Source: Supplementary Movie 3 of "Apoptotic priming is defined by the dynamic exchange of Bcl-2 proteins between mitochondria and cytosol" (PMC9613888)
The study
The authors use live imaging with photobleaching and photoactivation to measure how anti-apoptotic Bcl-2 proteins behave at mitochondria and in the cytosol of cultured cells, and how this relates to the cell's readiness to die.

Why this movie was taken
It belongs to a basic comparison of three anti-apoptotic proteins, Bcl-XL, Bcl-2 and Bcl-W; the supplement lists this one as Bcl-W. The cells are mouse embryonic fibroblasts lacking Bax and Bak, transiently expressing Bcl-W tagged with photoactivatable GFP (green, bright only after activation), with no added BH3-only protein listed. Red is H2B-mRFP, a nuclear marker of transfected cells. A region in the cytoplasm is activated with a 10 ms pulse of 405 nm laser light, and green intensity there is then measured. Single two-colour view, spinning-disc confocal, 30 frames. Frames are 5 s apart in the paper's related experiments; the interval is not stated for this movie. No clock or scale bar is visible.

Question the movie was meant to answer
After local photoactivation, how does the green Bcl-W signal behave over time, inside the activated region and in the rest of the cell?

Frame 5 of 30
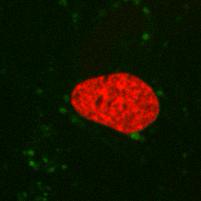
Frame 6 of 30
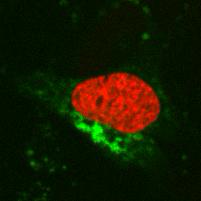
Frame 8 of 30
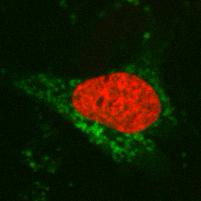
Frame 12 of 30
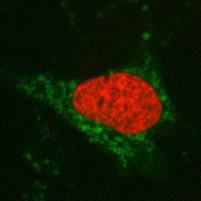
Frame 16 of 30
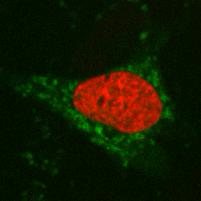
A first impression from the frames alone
Diffuse Bcl-W spreads within one interval, but mitochondria fill over many, with nearer ones ahead. Frames: at frame 6 a faint haze already reaches the nucleus and extensions. Granular structures in the left extension become clear at frames 7-8, while those on the far side of the nucleus start lower and keep gaining for longer. Knowledge: if the soluble pool were well mixed within seconds, all mitochondria should fill at a similar rate set by release and rebinding, whatever their distance. Inference: the distance order suggests capture on the way (rebinding slows spread), passage along connected membranes, or a cytosol not fully mixed in the narrow space beside the nucleus. This could separate slow release from diffusion slowed by rebinding, which a single patch-decay curve cannot do.

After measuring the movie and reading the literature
Nearby mitochondria glow first, as diffusion predicts
In one cell, Bcl-W lit up in a small patch appears more strongly on nearby than on distant mitochondria, but this order is already set in the first image and the later filling pace does not depend on distance, so ordinary diffusion, perhaps with some spill of the laser light, is enough to explain it.

The tests that would settle this cannot be run: there is no tail-deleted or fixed outer-membrane control, no image within half a second of the pulse, no mitochondrial marker, and one cell per condition. The one test that could be run on this movie, whether filling pace depends on distance, came out against the claim.

The simple picture is right. At frame 6 a haze covers most of the Bcl-W cell; over the nucleus it is at 0.85-1.0 of its late level, with no halo outside the cell. Mitochondria then brighten in place while the patch fades. At frame 6, relative brightness falls strongly with path distance (rho=-0.85; -0.78 after alignment).

What happens next is not ordered. Among 31 patches, the share of the remaining rise completed by frames 7-9 is unrelated to distance (rho=-0.00, 95% -0.39 to 0.37). Mitochondria on the right of the nucleus are far by path and fill fastest, while the left tip and top right are slow. The gradient therefore arises in the unseen interval before frame 6. Some is probably light spill: with tBid, where Bcl-XL hardly moves, frame 6 already shows a graded skirt.

The reader's premise also needs correction. The cytosol is not fully mixed at frame 6: haze in the tips is at 0.25-0.45 of its late value. Ordinary diffusion with binding in the real outline fits (rms 0.09) better than a well-mixed pool (0.112), whose errors are ordered by distance. But a single effective diffusion of 4-8 um2/s fits as well (0.067-0.095), and an earlier fit barely separated the choices. Slowing by rebinding is thus possible but untested. Such a value is too fast for travel along membranes as the main route, by comparison with an ER membrane protein; this is inference.

Early distance order is significant in 3 of 4 usable cells. Slower later filling holds in only 1 of 4, Bcl-XL (rho=-0.48), and shrinks to -0.22 when local brightness is adjusted. Noxa loses significance after alignment; Bcl-2 has too few patches.

The paper prints this cell in Fig S1B and plots only loss inside the box (Fig 1B). I found no distance or diffusion analysis in the text searched. Release and reuptake elsewhere were measured for Bax by the same method (PMC3594749), and mixed diffusion-binding behaviour is established theory (PMC8205911). This is an expected case, with one useful caution: a patch-decay half-time may not be a pure release rate.

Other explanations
1. Spill of the 405 nm pulse, focus or position make the frame-6 gradient: contributes about 60%, sole cause about 15%. FOR: labelling at frame 6 extends beyond the drawn box; Bcl-XL+tBid has frame-6 values 0.096, 0.061, 0.046, 0.029, 0.012 of the patch with distance while hardly moving; later filling in Bcl-W is distance-independent. AGAINST: Bcl-W values are higher (0.18 to 0.05) and the far ones later rise two- to threefold.
2. Well-mixed cytosol, filling limited by release and rebinding, in Bcl-W: about 15%. FOR: no distance effect after frame 6. AGAINST: unmixed haze in the tips; model errors ordered by distance.
3. Passage along joined outer membranes as main route: about 5%. AGAINST: a single-diffusion model needs 4-8 um2/s in this cell, above the about 1.3 um2/s reported for an ER membrane protein; distant mitochondria brighten in place after haze. Not excluded: no mitochondrial marker, no connectivity measured.
4. Mixing blocked beside the nucleus: about 10%. AGAINST: the right side of the nucleus fills fastest; passable and blocked models both fit. FOR: the region above the nucleus is late.

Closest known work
Nearest: PMC3594749 (opened, passages): paGFP-BaxS184V activated in one region and mitochondrial association measured in a distinct region, plus tests of re-association. Same: release to cytosol and rebinding elsewhere. Differs: Bax, much slower (t1/2 about 200 s), no distance order in the passages read. PMC9613888 (opened): same cell, loss from the patch only. PMC8205911 (opened, passages): two-species diffusion-binding theory, effective-diffusion regime, poorly separable rates; same physics. PMC3158749 (opened, passages): non-binding protein diffusion in real cell geometry. PMC10432226 (opened, passages): region-dependent arrival after photoactivation, within ER membrane. PMC5020405 (opened, passages): Bax release from isolated mitochondria. PMC5864878 (abstract only). What is left as new: only a distance description for Bcl-W (and one Bcl-XL cell), of an expected kind.

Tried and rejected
Distance-dependent filling rate in Bcl-W: not found after frame alignment. Weak Noxa effect: lost after alignment. Bcl-XL effect: much reduced by brightness adjustment; 434 saturated pixels in its frame 6, so its patch decay is unreliable. Single-exponential regional rates: unstable for haze pixels, not in distance order. Simulation from the activation box: does not separate finite from instant mixing. Crosstalk halo: none outside the cell. Nuclear entry: light from cytosol above and below not separable. Bcl-XL+Bad segmentation failed. Noxa movie has red/green overlap in the patch.

